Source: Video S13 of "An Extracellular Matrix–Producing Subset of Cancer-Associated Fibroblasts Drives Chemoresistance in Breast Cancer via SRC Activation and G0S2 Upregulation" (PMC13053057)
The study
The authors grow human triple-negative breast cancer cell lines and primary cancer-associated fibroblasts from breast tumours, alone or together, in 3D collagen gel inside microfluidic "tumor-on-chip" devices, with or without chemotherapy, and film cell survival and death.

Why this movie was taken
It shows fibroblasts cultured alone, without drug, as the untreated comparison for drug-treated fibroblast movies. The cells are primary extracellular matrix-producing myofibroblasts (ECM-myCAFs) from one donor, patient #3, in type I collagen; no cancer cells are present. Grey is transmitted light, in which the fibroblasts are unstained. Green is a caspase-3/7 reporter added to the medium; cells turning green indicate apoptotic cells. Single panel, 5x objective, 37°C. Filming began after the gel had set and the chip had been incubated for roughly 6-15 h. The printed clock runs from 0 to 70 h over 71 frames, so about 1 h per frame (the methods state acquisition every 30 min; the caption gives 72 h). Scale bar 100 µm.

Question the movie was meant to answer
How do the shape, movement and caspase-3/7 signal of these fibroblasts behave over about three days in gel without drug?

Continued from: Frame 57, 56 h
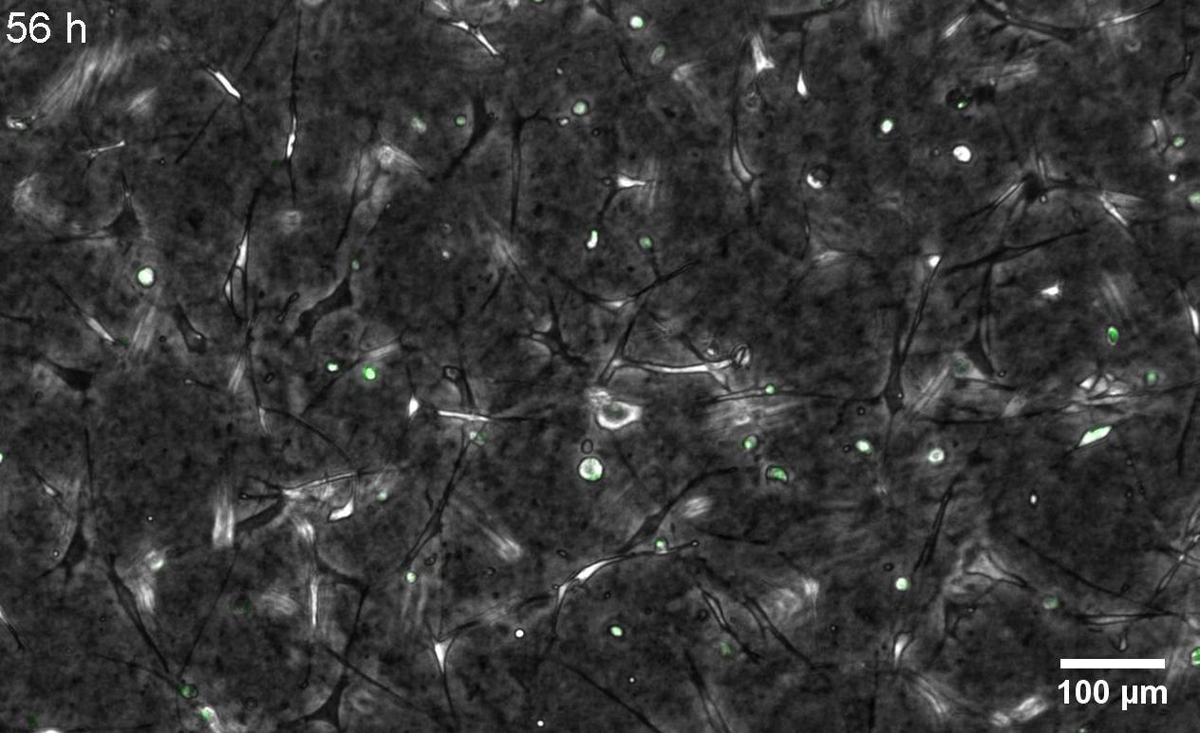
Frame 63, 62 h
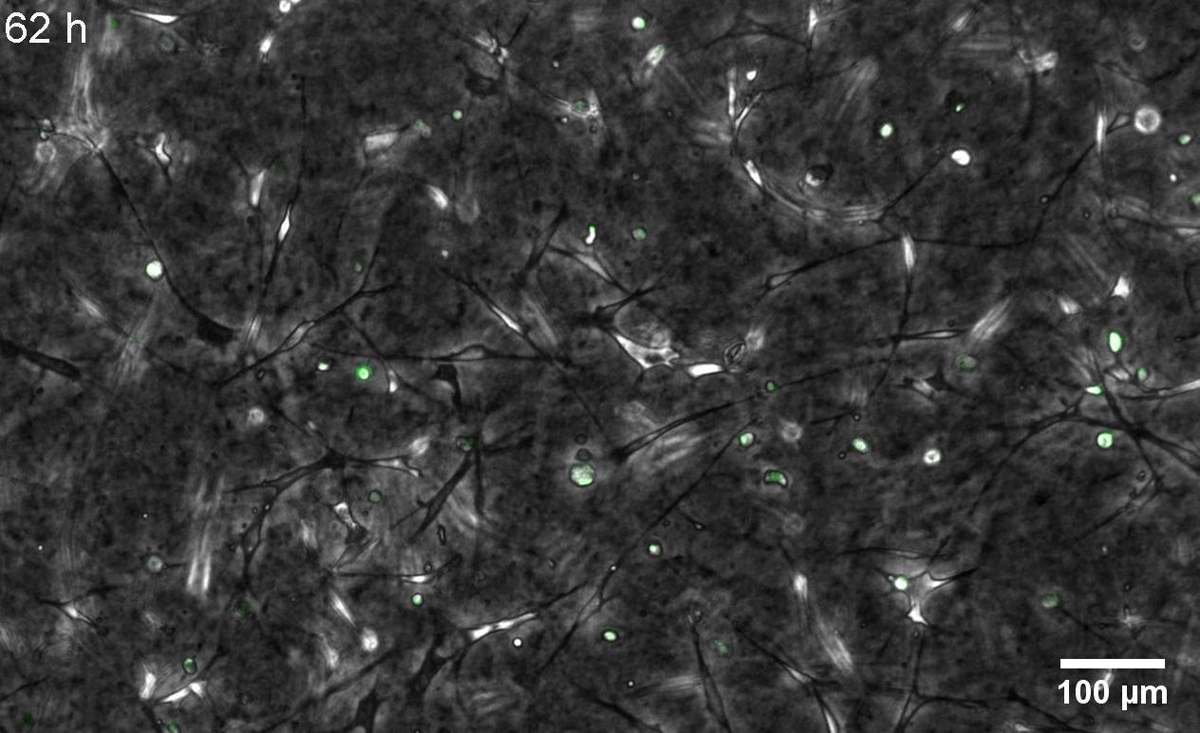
Without drug, the fibroblasts continue to separate temporary contraction from commitment to death. In the close-up, the compact ring-shaped cell re-spreads without strong caspase-3/7 signal, becoming angular by 58 h and multi-armed by 61–62 h as it probably rebuilds collagen adhesions. Below it, a spindle body slides about 60 µm along its own process between 56 and 58 h, then slows, briefly becomes triangular and stretches again, leaving the reporter-positive body at its former end in place.

The granular round body brightens sharply by 57 h and stays positive. It was positive at 0 h and then lost its signal, so this second rise is not a first entry into apoptosis; late membrane failure letting in fresh reporter is one guess.

On the right, the angular positive cell keeps its shape until 60 h, becomes a rounded, speckled body at 61 h and condenses by 62 h. Detectable caspase activity thus precedes its collapse by about six hours, probably because its adhesions and cytoskeleton held until a late, fast release.

At the upper right, two touching round, reporter-negative bodies appear only at 60 h and are gone by 61 h without gaining signal, a possible division with respreading. Most spindle cells remain negative.

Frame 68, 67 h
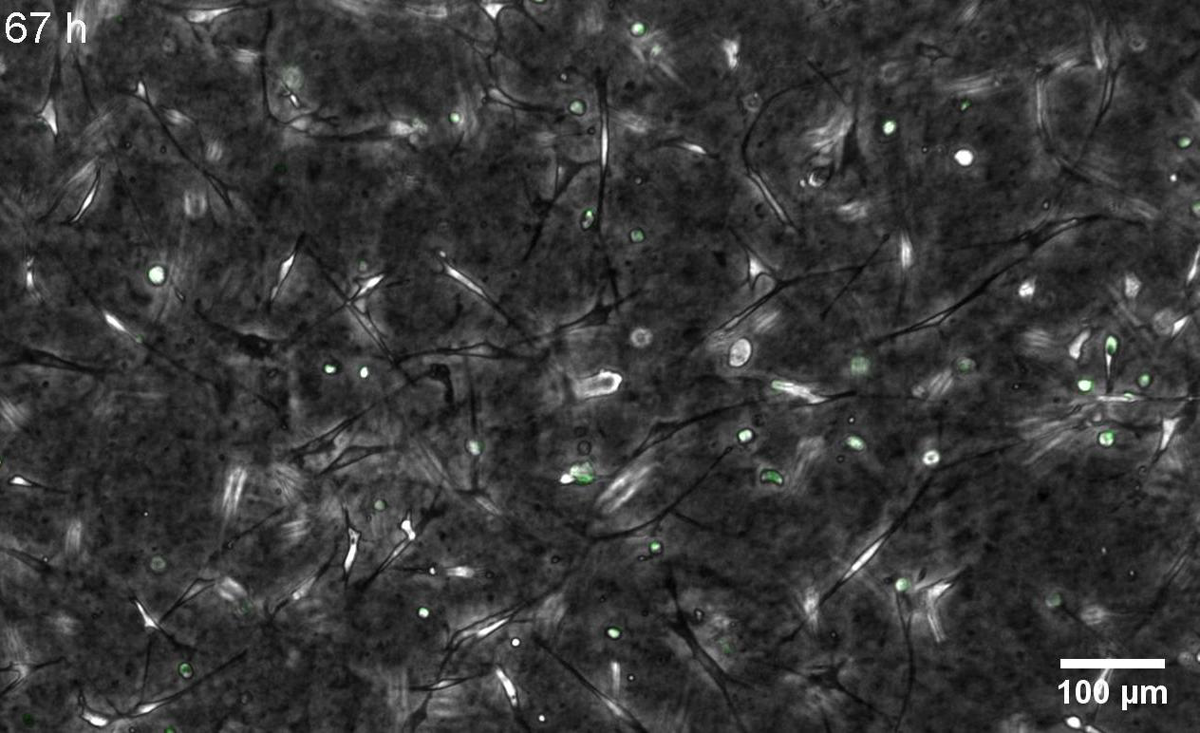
The fibroblasts remain contractile and motile after more than 60 h without drug. In the close-up, the cell that had re-spread retracts its arms again: it is angular at 64 h, has one tail at 65 h, and is compact and blunt by 67 h, with no detectable caspase-3/7 signal. Probably its collagen adhesions fail one by one while myosin tension draws the body in; this cell's earlier recovery makes death only one possible outcome. To its right, a reporter-negative body that has sat rounded at this place since 0 h, lately looking like a small loop, is replaced between 64 and 65 h by a smooth bright oval about 25 µm across. Late swelling of an inert body, or a live cell rounding over it, would fit.

The granular positive body loses its round outline between 65 and 66 h as a bright piece appears against it; a live neighbour pressing on it or fragmentation would fit. A nearby spindle crosses a faint remnant, whose signal now lies along one end, so overlap, uptake or the cell's own caspase activity cannot be separated.

Elsewhere, two strong positives shrink or dim within an hour, and new activation is sparse.

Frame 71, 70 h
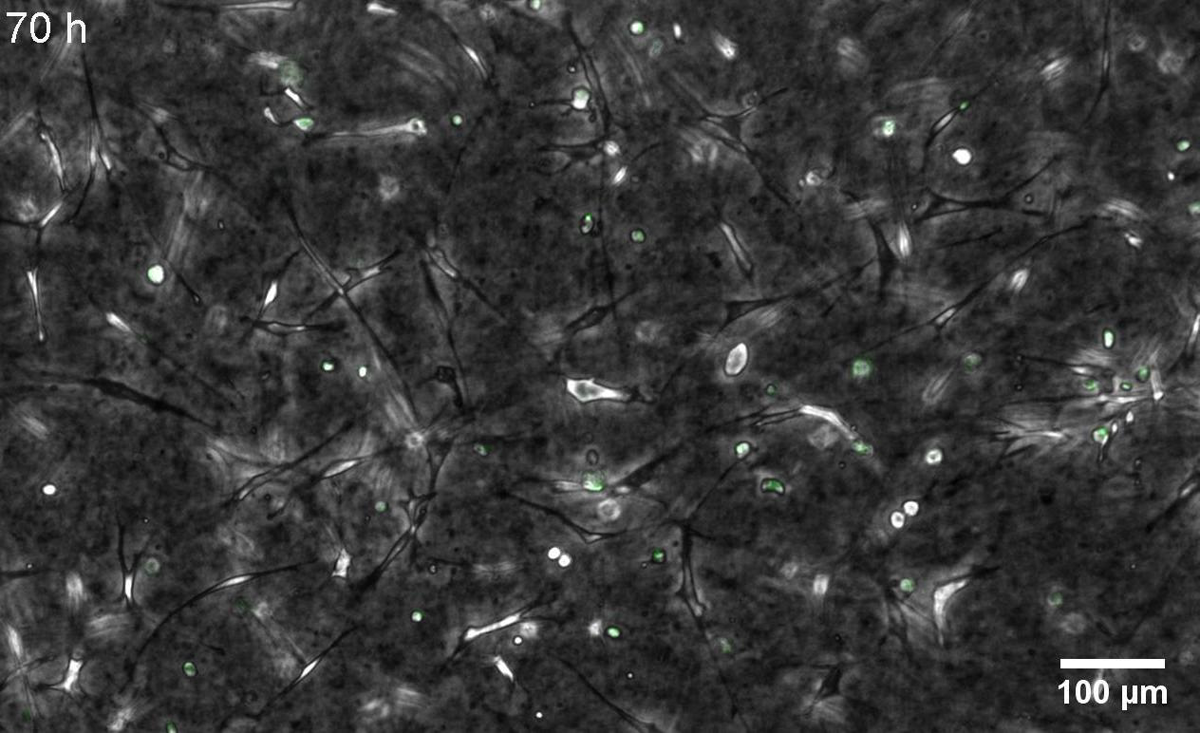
At least two untreated fibroblasts probably divide in the final hour. Two pairs of touching round, reporter-negative bodies appear at 70 h, one in the close-up and one on the right, each where an elongated cell lay at 69 h and each lined up within a few degrees of that cell's long axis. In collagen gels, the long axis of elongated mitotic cells predicts the division axis [PMC4872764], so this supports division, though no mitotic figure is seen. By contrast, the smooth oval stays single, making division less likely there.

The compact blunt cell re-spreads again by 69–70 h, still without detectable caspase-3/7 signal. Below it, a thin process extends from the granular positive body, favouring a live neighbour over fragmentation. The spindle with signal at one end moves off, leaving a faint positive remnant; that was overlap, not uptake or its own caspase activity.

In the close-up, straight processes converge on a round anchorage. An old positive remnant nearby changes brightness as cells cross it, but its signal is steady, so it is not newly lysing. On the right, among several recent deaths, one positive body flares at 68 h and falls back by 69–70 h, consistent with rupture. Through 70 h, most elongated fibroblasts remain motile and reporter-negative, with scattered death continuing.

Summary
The fibroblasts behave as a contractile network: each cell probably grips collagen, extends processes, pulls its body along and releases. At 0 h most are already spread and form a loose network. Links then turn over within hours: straight cords, some over 300 µm, form and give way (for example 31–33 h and 39–40 h), and cell bodies move in bursts. One cell recognised by its central oval, probably its nucleus, could be followed hour by hour from 25 to 69 h: it typically moved about 15–20 µm in an hour, at most about 50, and ended only about 40 µm from its start. Lasting collagen remodelling was not established, because most fibrous streaks came and went like out-of-focus cells.

Death runs alongside as scattered single-cell events. A few compact bodies carry caspase-3/7 signal at 0 h; new positive sites appear fastest between about 13 and 32 h and more slowly afterwards. Several dying cells swell and flare for a single hourly frame, then drop to a small remnant by the next (20, 22, 24, 32, 40, 46 h), as expected when apoptosis ends in membrane rupture; caspase-3 can drive such secondary necrosis in other cells [PMC5216131]. Other remnants persist for many hours. Paired round bodies, clearest at 70 h, suggest some cells also divide. Long, motile, reporter-negative fibroblasts remain at 70 h.

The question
Without drug, most of these fibroblasts stay elongated or branched, motile and caspase-3/7-negative for 70 h, while a minority die, usually as compact bodies. The 0, 18, 32, 46 and 70 h frames show this, and the hourly frames show the movement. The movie answers clearly for shape and movement but only partly for death. Visible positive bodies rise from about 5 at 0 h to about 30 by 27 h and then stay near 28–39, because new ones are offset by fading; remnants accumulate and cells leave focus, so this is not a death rate. The companion doxorubicin movie of the same donor ends at a similar count (about 25), but fields and display scaling differ, so no drug effect or resistance can be concluded from the pair. One field from one patient cannot show variation between donors, and slow changes in average speed or cell number were not measured.

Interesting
1. Shape and death are loosely coupled. One cell rounded before detectable signal (37–39 h), while another stayed angular and positive for about six hours (54–60 h). A compact cell re-spread without signal (46–51 h), and the traced cell rounded and re-spread twice (54–62 and 64–70 h). Adhesion strength may set when a cell collapses. Confidence is moderate; hourly tracking with actin, adhesion and membrane-integrity markers, with and without ROCK inhibition, would test this.

2. Dead bodies persist and may serve as handholds. One central body was positive at 0 h, faded by 5 h, stayed in place while fibroblasts pulled against it, and became positive again from about 47 h, sharply at 57 h. A reporter-negative round body is therefore not proof of a live cell. Fibroblasts also touched or crossed other remnants and left them behind (36–38, 56–58, 67–70 h). Persistence is well supported; mechanical anchorage, poor clearance and the cause of the returning signal are guesses. Confocal imaging with collagen reflection, bead displacement, a membrane-integrity dye and a pH-sensitive uptake dye would test them.

3. Fibroblasts may divide by brief rounding in gel. Paired round, reporter-negative bodies appear at 29, 38, 60 and 70 h; the 29 and 60 h pairs vanish within an hour without signal, and the two 70 h pairs lie along the axis of the elongated cell seen an hour before. Confidence is fairly high at 70 h, lower earlier. A histone reporter imaged every few minutes, or EdU, would test it.

